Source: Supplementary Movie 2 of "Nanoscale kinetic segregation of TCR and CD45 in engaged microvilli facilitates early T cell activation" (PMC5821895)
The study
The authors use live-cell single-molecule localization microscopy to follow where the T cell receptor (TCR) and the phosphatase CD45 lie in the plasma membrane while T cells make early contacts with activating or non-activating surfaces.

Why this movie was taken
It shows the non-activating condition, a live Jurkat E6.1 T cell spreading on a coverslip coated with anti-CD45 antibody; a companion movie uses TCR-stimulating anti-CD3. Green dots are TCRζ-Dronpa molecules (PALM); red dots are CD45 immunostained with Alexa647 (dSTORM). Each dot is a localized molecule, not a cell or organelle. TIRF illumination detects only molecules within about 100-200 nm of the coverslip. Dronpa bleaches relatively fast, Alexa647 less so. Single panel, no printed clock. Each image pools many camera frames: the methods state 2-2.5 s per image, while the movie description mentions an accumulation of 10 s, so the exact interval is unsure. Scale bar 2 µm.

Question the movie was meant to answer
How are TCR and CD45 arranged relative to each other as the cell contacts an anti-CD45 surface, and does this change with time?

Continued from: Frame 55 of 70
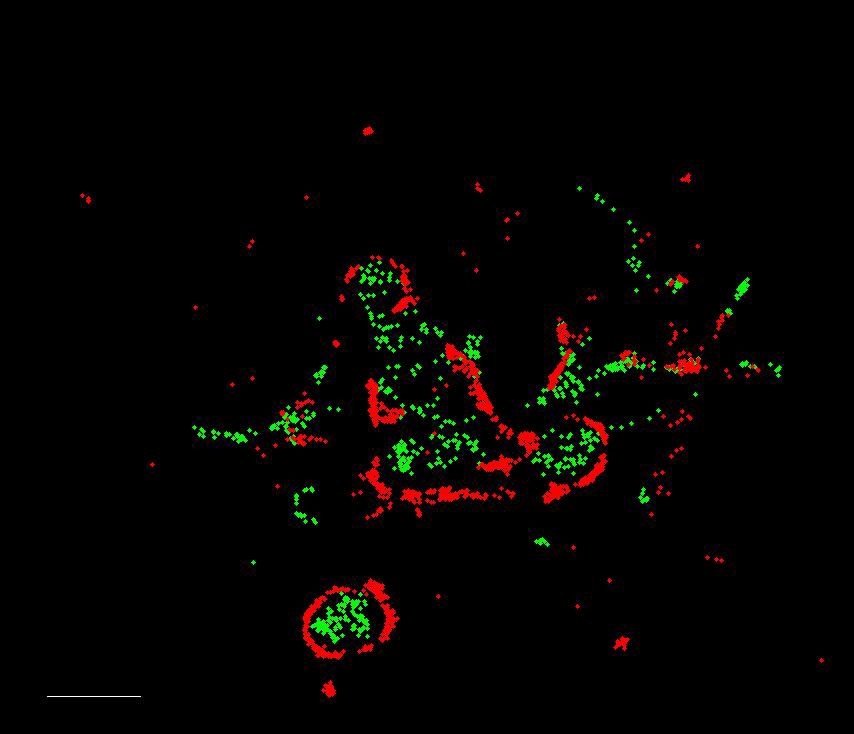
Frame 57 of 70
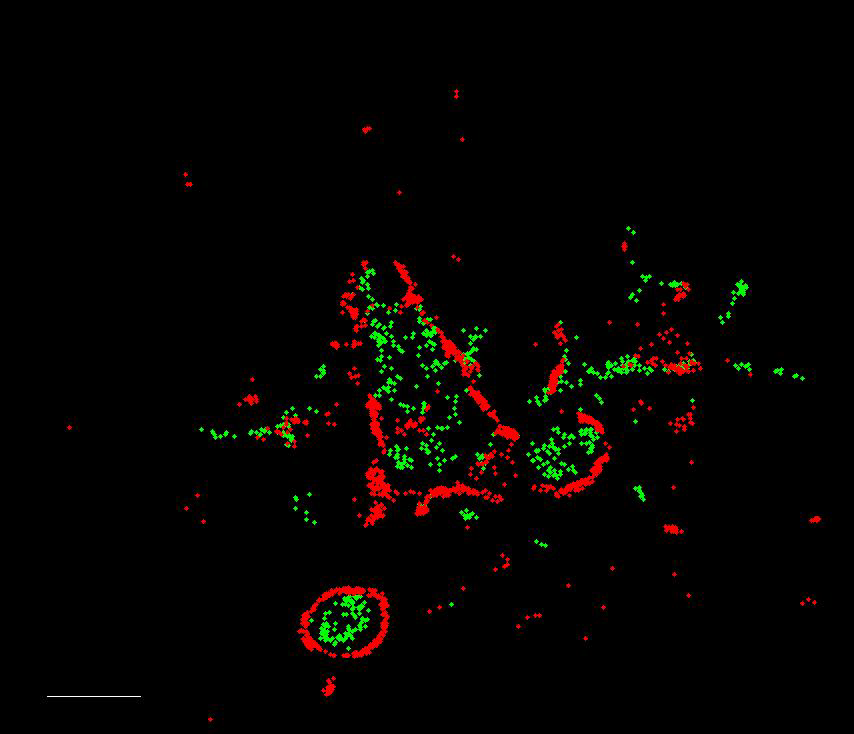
The cell is joining its top patch and the rest of the central contact behind one longer CD45 edge. On the bridge side, separate CD45 segments line up into a nearly straight, slightly broken border about 4.5 µm long. CD45 that crossed the neck of the top patch is gone, while the short inward CD45 branch on the opposite side first lengthens, then scatters. Straightening suggests membrane stretched between anchored points, probably by cortical tension, with CD45 lying along the edge where the membrane lifts.

TCR refills the upper central region behind this border, so its recent thinning was not a lasting loss of label.

The border with the second contact remains unsettled: a diagonal CD45 strand briefly separates the cores, then withdraws to scattered molecules, and the lower outer borders still do not meet. A small TCR patch also persists outside the central border. The lower contact's ring closes its gaps around a nearly CD45-free core without widening, so its segregation is again the most stable.

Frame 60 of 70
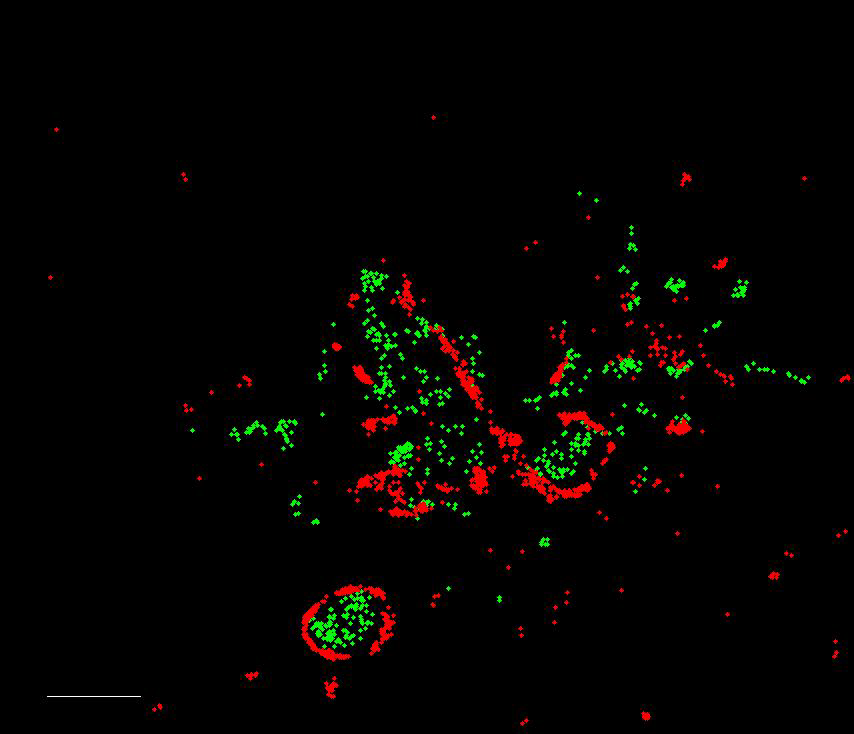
The cell is closing the CD45 border between the second and central contacts again. CD45 first extends from the node between them, then forms a diagonal strand that joins the second ring's lower border. The TCR core stays nearly CD45-free but narrows into a slanted oval. Membrane between the contacts probably dips in and out of TIRF reach, with its CD45-bearing slope seen only at some moments.

The central contact's long border does not last either. CD45 briefly encircles the top patch, then opens, and the far-side border breaks into short segments. One points inward above a TCR cluster about 0.5 µm wide that has condensed in the lower lobe, between CD45 above and below. TCR can therefore concentrate without deliberate engagement, although repeated blinking of the same Dronpa molecules could exaggerate this.

The TCR-bearing process on the far side loses its CD45, while the lower ring keeps its size and separate core despite small gaps.

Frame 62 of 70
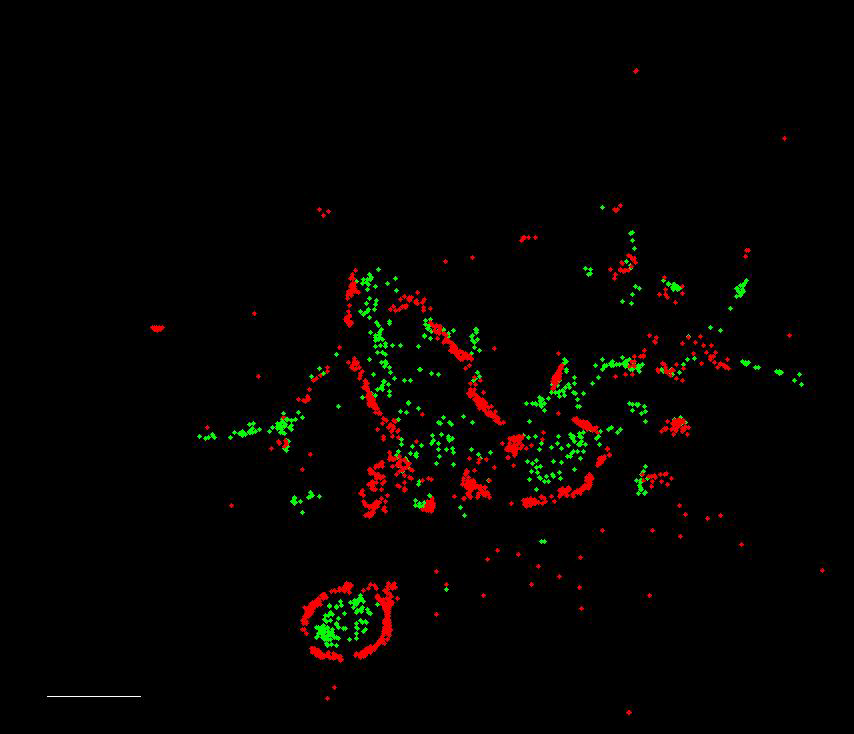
The cell keeps remodelling the borders of the central and second contacts, and CD45 turns over faster than the TCR zones it outlines. The second contact's CD45 ring almost closes, then opens toward the central contact: the diagonal strand is lost, leaving the compact node and a lower arc. The TCR core broadens toward that opening without merging with central TCR, so the slanted oval I described was only a passing shape. Probably the membrane there flattened and shifted its CD45-bearing edge, though sparse sampling could also open the gap.

In the central contact, far-side CD45 segments align into a border about 2 µm long, while the lower border breaks into clusters. The condensed TCR cluster disperses as CD45 appears nearby, so it was not a stable assembly.

The far-side TCR process, incompletely sampled just before, is again seen along about 2 µm, and a sparse TCR-CD45 trail then links it toward the central contact, consistent with a microvillus or filopodium lying lengthwise on the glass. In the lower contact, TCR redistributes inside an essentially unchanged ring.

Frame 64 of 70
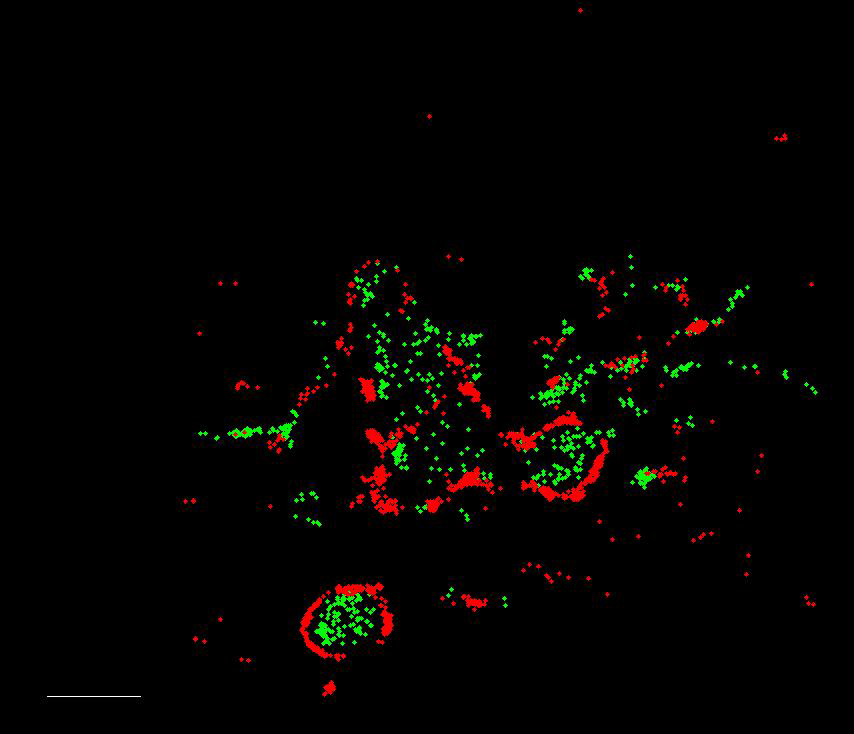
The cell is rebuilding the second contact as a separate TCR-core, CD45-rim unit. CD45 first arcs over the top, then joins the compact node and the outer and lower borders into a C-shaped rim about 1.8 µm across, open only toward the lower central contact. The TCR core remains nearly CD45-free and does not spill through this opening. That could mean membrane shape or local adhesion helps hold it, but an image opening is weak evidence: at the lower contact, most gaps in the ring contain CD45 in the paper's close-up of what appears to be the same contact (Supplementary Movie 4).

The central contact changes differently. Its bridge-side border briefly reaches the node, then retracts, leaving a gap of about 0.5 µm. The far-side border first bends inward as a continuous strand, then breaks into compact clusters, while TCR becomes more evenly spread across the interior. TCR distribution therefore does not simply follow CD45 continuity, although blinking and sparse sampling could exaggerate the breaks.

The lower ring opens at its lower side, yet TCR, briefly sparse at the centre, refills the core without escaping. The far-side TCR process keeps its CD45-bearing link to the central contact, consistent with a settled microvillus or filopodium.

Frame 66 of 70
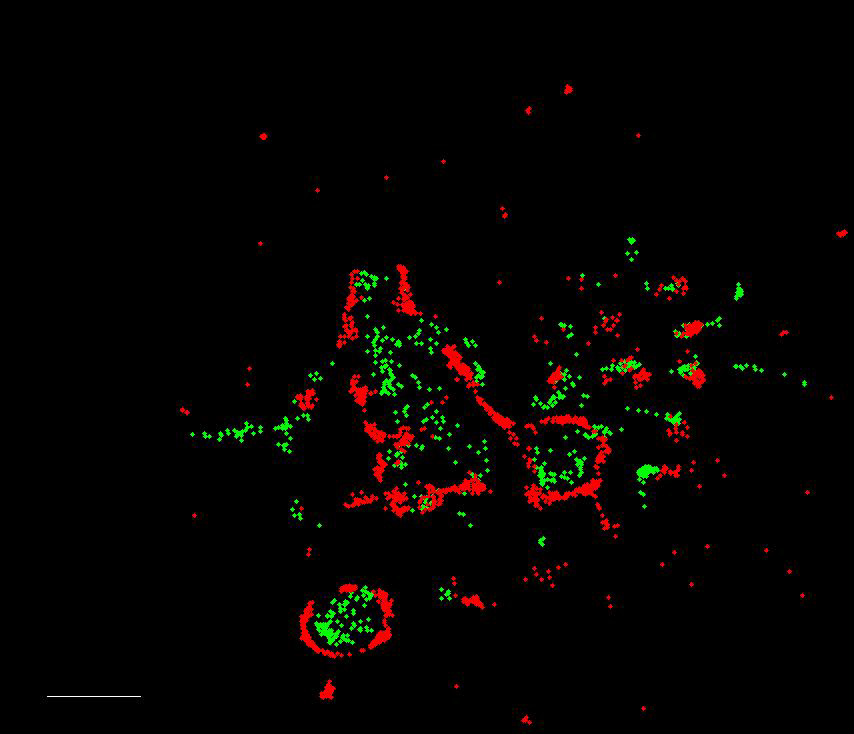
The cell is closing borders around both neighbouring contacts while keeping their TCR zones separate. CD45 on the bridge side first joins the node, which briefly thickens into a dense band between the contacts. This band then thins to scattered molecules as the second ring's lower border refills and its top and outer side join, leaving a nearly complete rim about 1.7 µm across. Its TCR core stays almost CD45-free but thins in its upper half, and a few TCR molecules lie at or beyond the outer upper corner, so the rim is not a strict fence. Probably the shared membrane slope, which carries CD45, shifts between the two contacts.

CD45 also strengthens along both flanks of the top patch, which opens at its tip, and along the lower central border. The far-side border becomes almost continuous, then breaks.

The far-side process loses most of its link before a CD45 cluster and sparse TCR reappear, so the link is seen only intermittently. The lower ring closes below but gaps above, still about 1.8-1.9 µm wide.

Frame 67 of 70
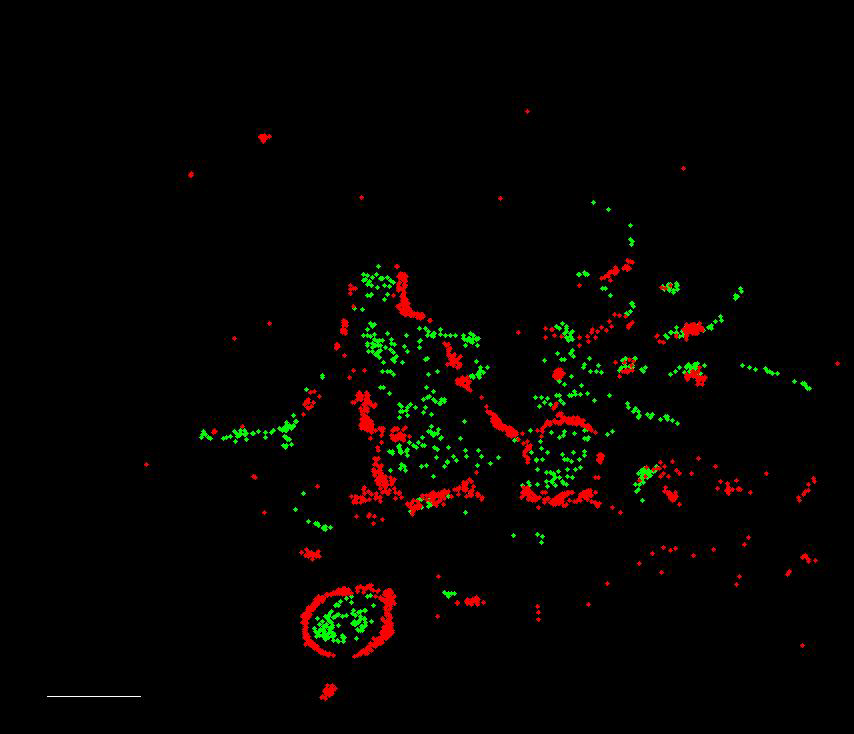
The cell keeps its TCR cores in place while the CD45 seen around them is again partly replaced, so the overall arrangement is unchanged. The second contact loses most CD45 along its outer side, keeping a top arc and a dense lower band. TCR now fills the core more evenly, including the upper half, and does not spread through the opening. The thinning I noted there was therefore brief, probably limited sampling or TCR redistribution rather than loss. Retention beside an open border would fit a role for membrane shape or adhesion, but the outer border may be present and unsampled.

In the central contact, the far-side border becomes more continuous as the upper bridge-side border breaks into clusters and CD45 thins along the top patch's far flank. Gain beside loss argues against uniform Alexa647 bleaching, though blinking could contribute. The lower ring closes above, leaving a small gap below, around a separate core. The far-side process regains a nearly continuous TCR line about 2 µm long, with little CD45, consistent with a microvillus or filopodium lying on the glass.

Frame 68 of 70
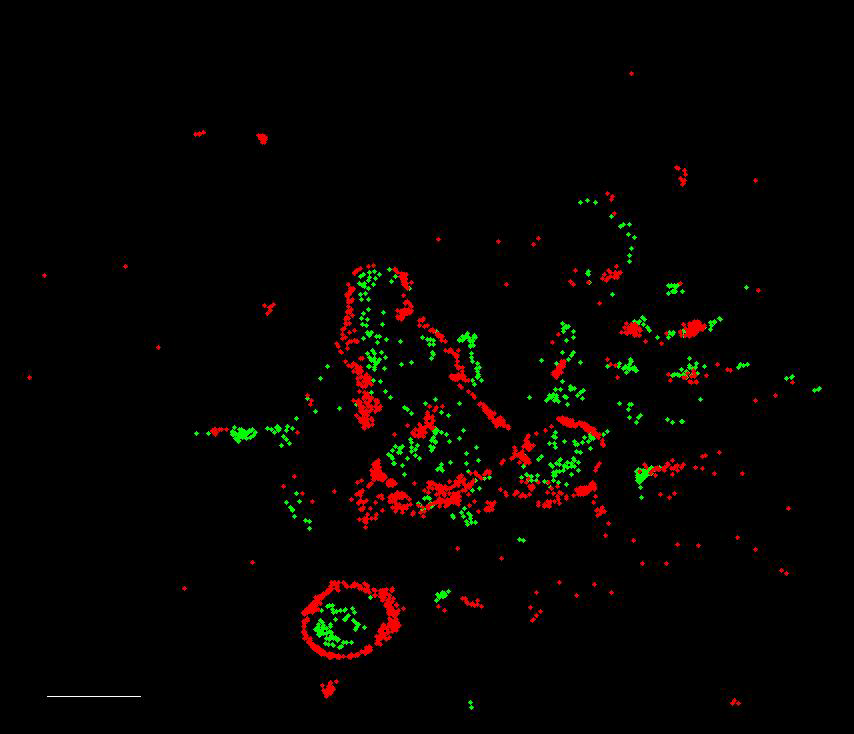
The cell continues to reshape CD45 borders around persistent TCR zones. Along the top patch and upper central contact, CD45 now lines the far flank almost continuously for about 3.5 µm, and the broken bridge-side clusters align into a strand. Lower on the far side, however, a gap of roughly 0.7 µm opens, and a CD45 cluster appears among central TCR, so the interior is not sealed off. TCR also lies outside the bridge-side and lower borders, again arguing against a strict fence.

Scattered CD45 now spans the space between the lower borders of the central and second contacts as the second contact's dense band loosens. Its core remains nearly CD45-free and separate, probably because only the intervening membrane slope is shifting; sparse sampling could contribute.

The lower ring closes completely, while TCR thins on the side of its core facing the second contact. A few TCR molecules still reach that side in the paper's close-up of what appears to be the same contact, so the zone becomes sparser rather than smaller. The far-side process's TCR line breaks into clusters, so its continuity was brief.

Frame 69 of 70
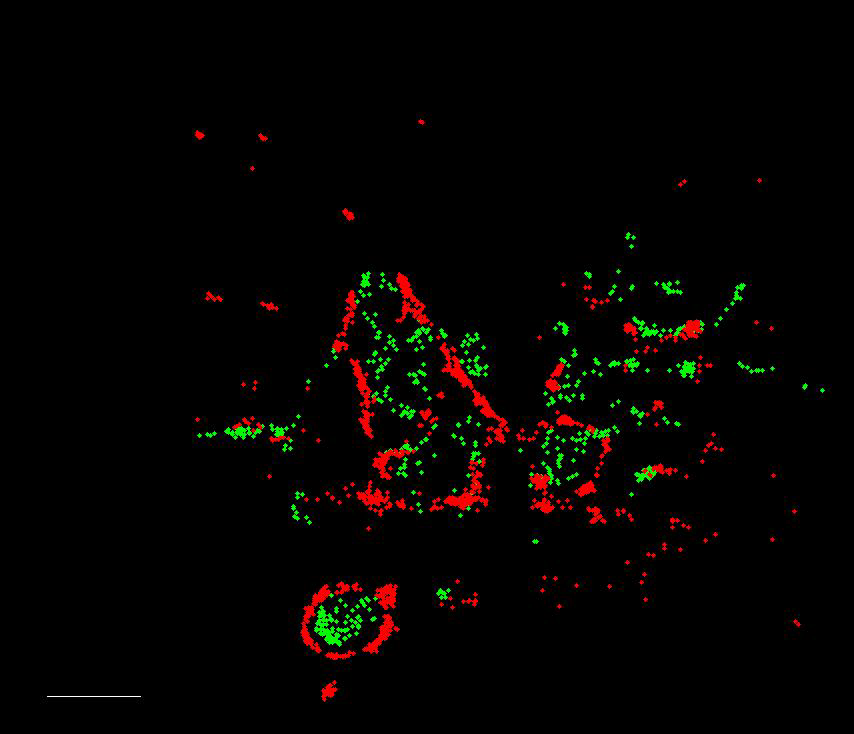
The cell pulls the central contact's CD45 into thinner, straighter edges and again clears the space beside the second contact. On the bridge side, separate segments join into a nearly continuous strand about 4 µm long, as if membrane were stretched between fixed points, probably by cortical tension. The broad lower border narrows to clusters, and CD45 turns up the side of the lower lobe. The scattered CD45 that had spanned the two lower borders is gone, leaving a gap of about 1 µm, so that span was no lasting merger.

The second contact loses its node and opens toward the central one while its outer side refills. Its TCR spreads more evenly without escaping, although the opening may only be an unsampled stretch of border. A TCR patch still persists outside the long strand, which is firmer evidence that CD45 edges do not strictly confine TCR.

In the lower ring, small CD45 gaps reappear as TCR refills the core, so the recent thinning was brief. The far-side process regains CD45 along its TCR line.

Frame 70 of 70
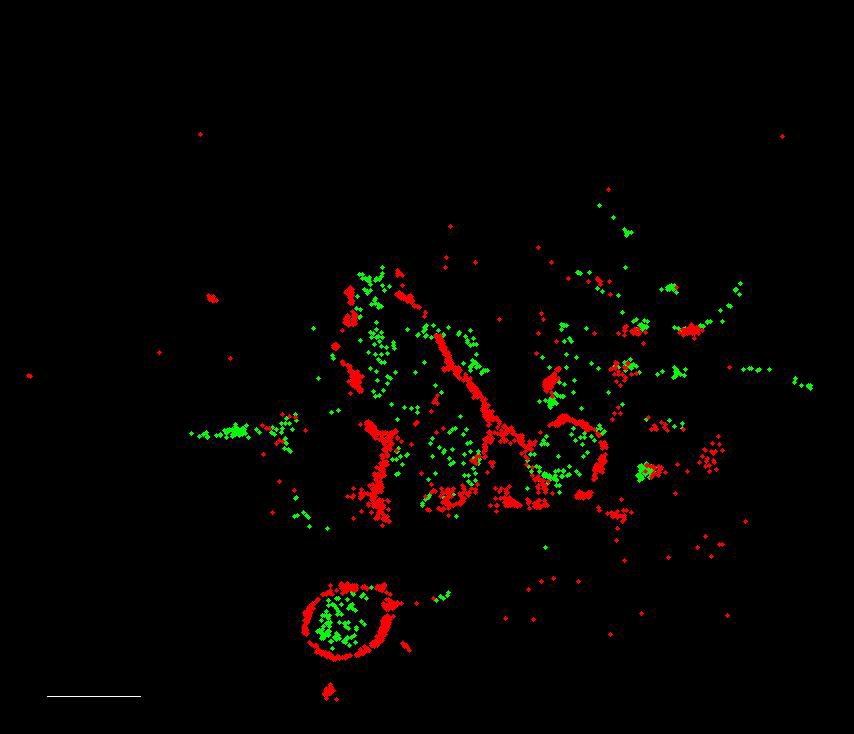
The cell ends the movie still shifting CD45 borders around separate TCR zones. The central contact's bridge-side strand now continues to the second contact's inner edge, and CD45 reappears between their lower borders, so the clearing I described was brief. Yet the second core stays nearly CD45-free and does not merge, probably because only the membrane slope between the contacts moves.

On the central contact's far side, CD45 condenses into a strand about 2 µm long while gaps open above and beside it. TCR still lies outside the bridge-side strand, so borders are not strict fences. The far-side process loses CD45 along its middle.

The lower contact keeps its ring about 1.8-1.9 µm wide around a separate TCR core. Thus, without deliberate TCR engagement, TCR-core, CD45-rim segregation arises and persists locally while its borders appear to turn over. Tight membrane contact that excludes bulky CD45 probably shapes it; being held by the coverslip antibody would instead be expected to keep CD45 in the closest zone, where it is absent. Sampling exaggerates gaps, and this movie does not measure TCR signalling.

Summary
T cells probe surfaces with microvilli. Membrane shape, close contact and adhesion can then sort TCR from the bulky phosphatase CD45, which regulates TCR signalling. Here the glass offers antibody to CD45 but none to TCR. The 70 images span about 2.3-2.9 minutes at 2-2.5 s each, or nearly 12 minutes at 10 s.

At frame 1 the cell touches the glass through a few narrow TCR patches beside or partly mixed with CD45, while other CD45 is scattered. By frame 19 the central patches have joined into a branched network, and by frame 27 this has filled into a contact with a broken CD45 rim. At the lower edge CD45 gathers first (frames 13-18), TCR lands at the same place (frame 19), and CD45 closes an almost complete ring around it by frame 35. The second contact repeats the order: a CD45 cluster (frames 26-28) gives way to TCR (frames 30-34), and a ring closes by frame 44. From frames 47 to 70 the borders of the central and second contacts repeatedly break, bridge and re-form. The lower ring stays about 1.8-1.9 µm wide, while thin outer processes change continually.

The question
On anti-CD45, TCR and CD45 start as neighbouring, partly mixed patches (frames 1-19) and become locally segregated, with TCR-rich cores and CD45-rich rims (frames 27-44). Segregation then persists while the borders appear to turn over (frames 47-70). It is clearest in the lower contact, whose centre holds no detectable CD45 through frame 70 once the ring has formed, recurs in the second, and stays incomplete in the central contact, where some TCR lies outside the rim.

The paper's close-up of what appears to be the lower contact (Supplementary Movie 4) sharpens this. CD45 is mixed with TCR at touchdown (about 30% of it inside the TCR area) and almost none remains inside eight images later. It also shows CD45 in about nine tenths of the ring gaps seen here, so many of these gaps are sparse sampling.

The movie answers clearly for the visible arrangement in this one cell, but only partly for cause. CD45 and TCR localizations do not decline overall in the second half, so bleaching is not the main explanation, but uneven antibody access to tight contacts could still hide CD45. In the companion anti-CD3 movie CD45 also lies outside TCR, but TCR concentrates at the edges of larger contacts instead of filling a core. That is one cell per condition. Passive CD45 exclusion from close contacts without TCR ligand is known from other work (PMC10036606, PMC8488633). Signalling is not measured.

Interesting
1. At both ring-forming sites CD45 arrives before TCR and is then found around it (frames 13-35 and 26-44). A microvillus may land side or shaft first, after which a TCR-rich tip flattens and pushes CD45 outward. Confidence is moderate for the order and low for the mechanism. Three-dimensional imaging of both proteins with a membrane marker during landing would test it.

2. The lower and second contacts both form rings about 1.7-1.9 µm across with TCR cores about 1.1-1.3 µm wide. Membrane bending or cortical tension may set a preferred contact size. Confidence is low, with two contacts in one cell. Measuring many contacts while changing tension or antibody density would test it.

3. TCR seems to stay in its core when the CD45 border opens (second contact, frames 64 and 67), as if membrane shape, adhesion or actin held it rather than a CD45 fence. Confidence is low, because gaps may be unsampled; TCR lying outside the central border is firmer evidence against a strict fence. Tracking single TCRs with a membrane-topography measurement, with and without actin inhibition, would test this.

